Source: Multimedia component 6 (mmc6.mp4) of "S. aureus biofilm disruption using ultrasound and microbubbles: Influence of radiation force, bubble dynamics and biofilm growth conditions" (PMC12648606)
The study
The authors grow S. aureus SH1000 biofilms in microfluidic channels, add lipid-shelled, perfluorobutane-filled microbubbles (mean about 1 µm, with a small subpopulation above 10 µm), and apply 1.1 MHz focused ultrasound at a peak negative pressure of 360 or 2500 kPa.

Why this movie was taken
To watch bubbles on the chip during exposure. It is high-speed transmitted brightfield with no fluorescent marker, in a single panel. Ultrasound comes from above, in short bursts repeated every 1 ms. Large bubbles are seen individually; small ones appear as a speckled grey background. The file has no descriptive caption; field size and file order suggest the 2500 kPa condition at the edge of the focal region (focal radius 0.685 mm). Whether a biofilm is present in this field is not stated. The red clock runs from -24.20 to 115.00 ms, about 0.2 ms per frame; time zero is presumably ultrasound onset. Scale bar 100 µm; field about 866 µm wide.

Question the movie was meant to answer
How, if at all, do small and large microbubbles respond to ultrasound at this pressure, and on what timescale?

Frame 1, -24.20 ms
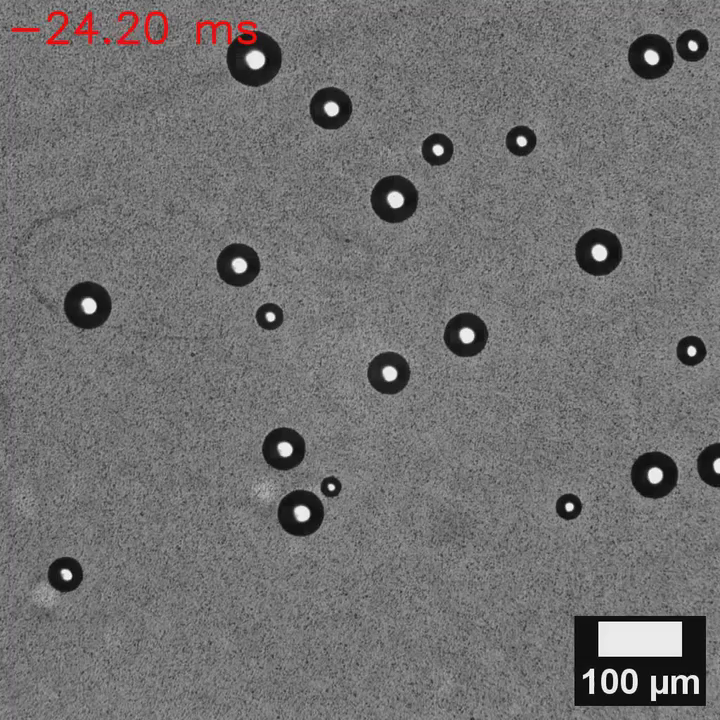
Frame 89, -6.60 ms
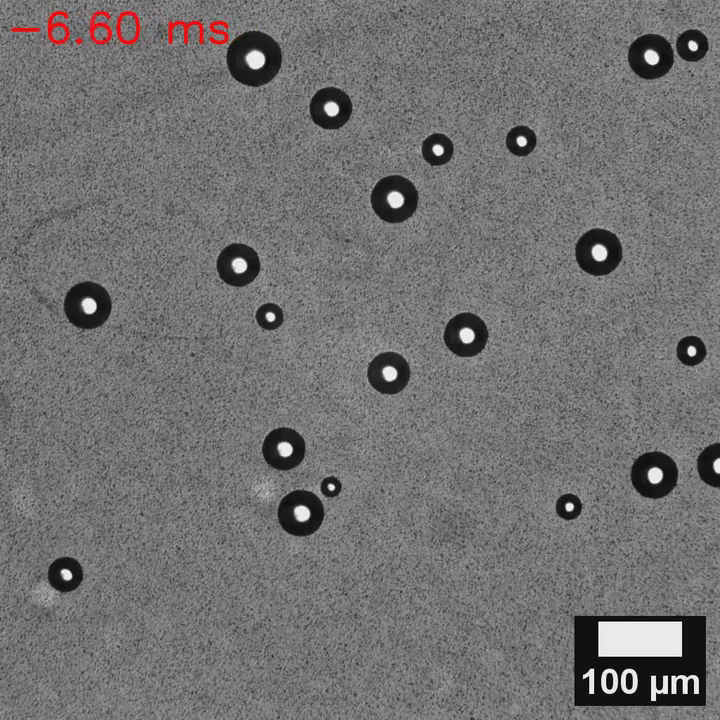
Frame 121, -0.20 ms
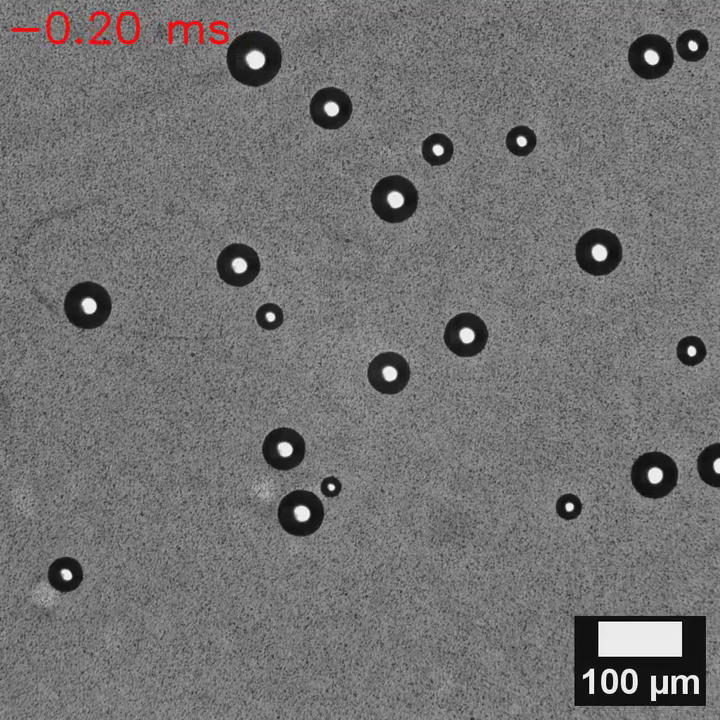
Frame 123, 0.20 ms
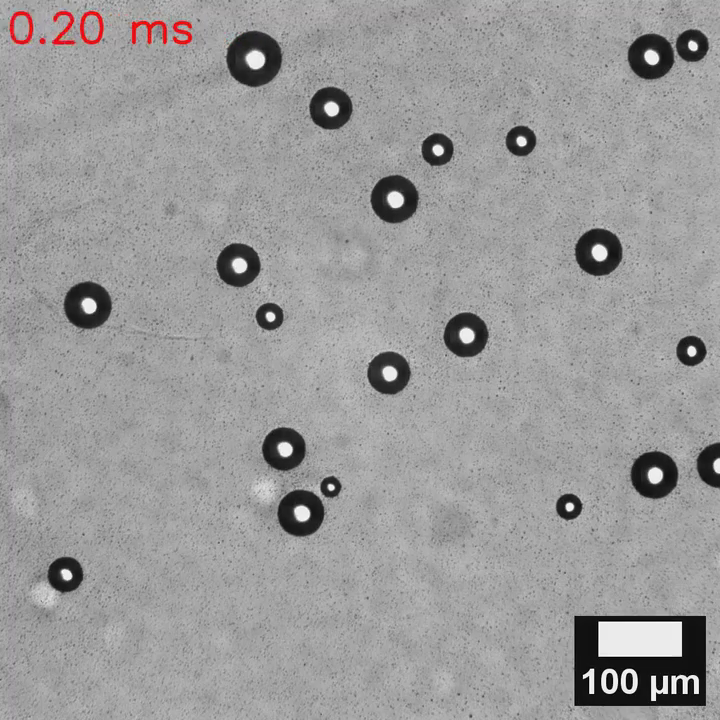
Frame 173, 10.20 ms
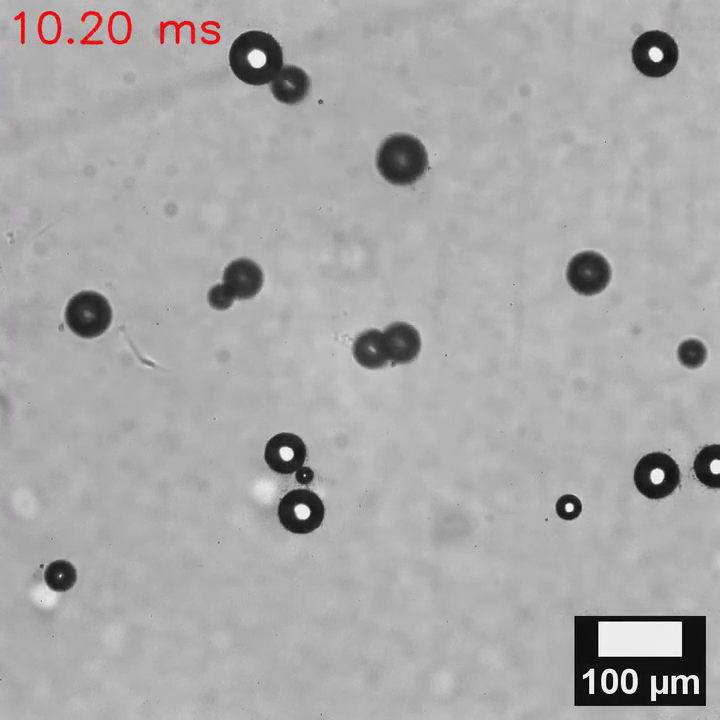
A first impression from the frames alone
A long pre-existing thread, dark before onset and thin afterwards, bends and may be the source of later rod-like fragments. Seen: before onset, faint dark dotted lines run through the speckle, one arching above the left large bubble and one extending from it toward the centre for over 100 µm. After the small bubbles vanish, the second line remains as a thin smooth curve (0.20 to 3.8 ms). It looks shorter at 7.8 ms, lies as a bent strand near the same bubble at 10.2 to 11.4 ms, and short pieces are nearby at 15.4 ms and later. Inference: small bubbles may have been lined up along or stuck to a fibre, and the fibre may then have been pulled, coiled or broken by bubble-driven flow. A biofilm streamer, a lipid strand and a contaminating fibre are all possible. The notes mention only a bending filament, not its pre-onset trace. If it is a streamer, this would be direct evidence of matrix being deformed by the large bubbles rather than by the first collapse.

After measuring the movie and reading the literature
Ultrasound-driven bubbles bend and break a hidden thread
In one movie, a thread of unknown material lying among tiny bubbles kept its place when ultrasound first cleared most of them, then over the next 5 to 15 thousandths of a second bowed, partly broke and was carried along by large bubbles.

This is one thread in one of six movies, and its material cannot be tested: nothing is stained and the paper does not say whether this chip held biofilm.

The thread itself is real. Before ultrasound, a dark arch, a tail beside the left large bubble and a strand toward the centre are each darker than all 300 comparison curves. Background-subtracted frames show them as one apparently continuous C. Small bubbles had probably gathered on the arch, which loses most of its darkness as they vanish. The strand hardly fades, so a bubble coat is not shown there.

The first pulse clears most small bubbles without a lasting shift. The measured stretch of strand stays within 0.4 um sideways to 4.2 ms. The arch is fixed only to a few micrometres, and a brief displacement between frames would be missed. From 4.6-5.0 ms the strand moves, at first both ways, and then bows by 32 um by 8.6 ms. The adjacent large bubble keeps its in-plane place to then, but jitters by 0.8 px as the strand starts, and a smaller neighbour moves at the same time. The cause of bowing is therefore open: streaming, radiation force, residual small bubbles or that neighbour.

The arch parts at 6-7 ms. From 9 ms the large bubble moves, and the strand shortens in projection from about 156 to 30 um, not steadily, and travels with it as a short rod. Coiling, tilting and breaking cannot be told apart. A long strand at 18.2 ms may be the same thread unfolded; some rods enter from outside.

A scratch is excluded: the trace bends and leaves, whereas a hair-like mark in mmc5 stays still as clusters pass. A weak static darkness under the arch explains at most a fifth of it. No moving thread was seen in five other movies, of which only two have sweeping bubbles.

After 5.8 ms the rest of the background changes little. That gives no support for a biofilm sheet being swept away, but lacks a positive control. Fibre, matrix and lipid all remain possible.

The paper shows this movie in Fig. 4b-ii and describes only bubbles. Bacterial streamers that fail in flow are known (PMC4997318). What remains new is a single thread bowing and parting within milliseconds among driven bubbles. It is compatible with the authors' large-bubble hypothesis but does not test it. Matrix, DNA and lipid dyes, biofilm-free channels and more threads would.

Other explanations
1. Speckle coincidence: rejected; 0 of 300 null curves match in each of 3 segments, and the line outlasts the speckle. About 0.01.
2. Fixed scratch or dirt: rejected for the strand (z -0.6 at frame 173, -0.4 late) and tail (late z -1.5). Against a clean rejection for the arch: late background still has z -2.2 (1.7% of nulls as dark), but at -2.8 grey levels versus -13.1 before onset, so static texture explains at most about a fifth. The arch also visibly parts and moves. About 0.01.
3. Biofilm streamer: for, thin, flexible, breakable, and S. aureus is grown under flow in this system. Against, no stain and no sign of a biofilm sheet being removed after 5.8 ms: early-late difference sd 0.54 against texture 3.68 at sigma 4 px. That test has no biofilm positive control, masks the bubbles, and is not perfectly clean (coarse-scale difference 0.50 against 0.11-0.14 between later windows; early-late texture correlation only 0.72-0.48). About 0.3.
4. Fibre or debris: for, hair-like marks in mmc5 and possibly mmc2. Against, the one tested mark was rigidly fixed, whereas this one bends and parts. About 0.45.
5. Lipid strand: for, lipid-shelled bubbles on the arch. Against, preparation centrifuged to remove aggregates. Untested. About 0.25.
6. Fragmentation versus coiling: arch parts; for the strand both remain open.
7. Large-bubble translation as the initial cause: not the adjacent bubble's in-plane travel; the smaller neighbour's motion is not excluded.

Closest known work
Nearest opened: PMC4997318 (passages), bacterial streamers that deform, fail locally and recoil in creeping flow. Same: a soft thread deforms and fails. Different: steady flow, bead tracers, known bacterial matrix, no ultrasound. Left as new: one unstained thread bowing and parting within milliseconds among ultrasound-driven bubbles, with no lasting shift after the first pulse.
PMC12648606 (source, opened): same movie, thread not described; already proposes that large bubbles rather than small-bubble destruction disperse biofilm.
PMC9227517 (word search only): real-time sonobactericide on biofilm; no match for streamer, strand, thread or filament.
PMC12256466 (passages): ultrasound and microbubbles fragment amyloid fibrin microclots on chip, by counts, not single threads.
Abstracts only: PMC7605868 and PMC5038340, driven bubbles deform soft gels; PMC12686920, acoustic flow and bubbles fragment metal dendrites; PMC5460265, air bubbles disrupt biofilm.
PMC4255984 (S. aureus streamers) was not available.

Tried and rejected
Averaging pre-onset frames: little gain, frozen speckle. Fixed mark: rejected. Lasting sideways shift by the first pulse: not found on the measured stretch, 0.4 um limit; the same measure does detect the later motion. Adjacent bubble's in-plane travel as initial cause: rejected. Bubble coat on the strand: withdrawn, since its contrast hardly falls when bubbles go. Pulse-locked motion: not claimed, free bubbles contaminate the frame differences. Stretch and elastic recoil: not claimed, lengths are projected and endpoints hand-set. Removal of a biofilm sheet after 5.8 ms: not seen, but no positive control.

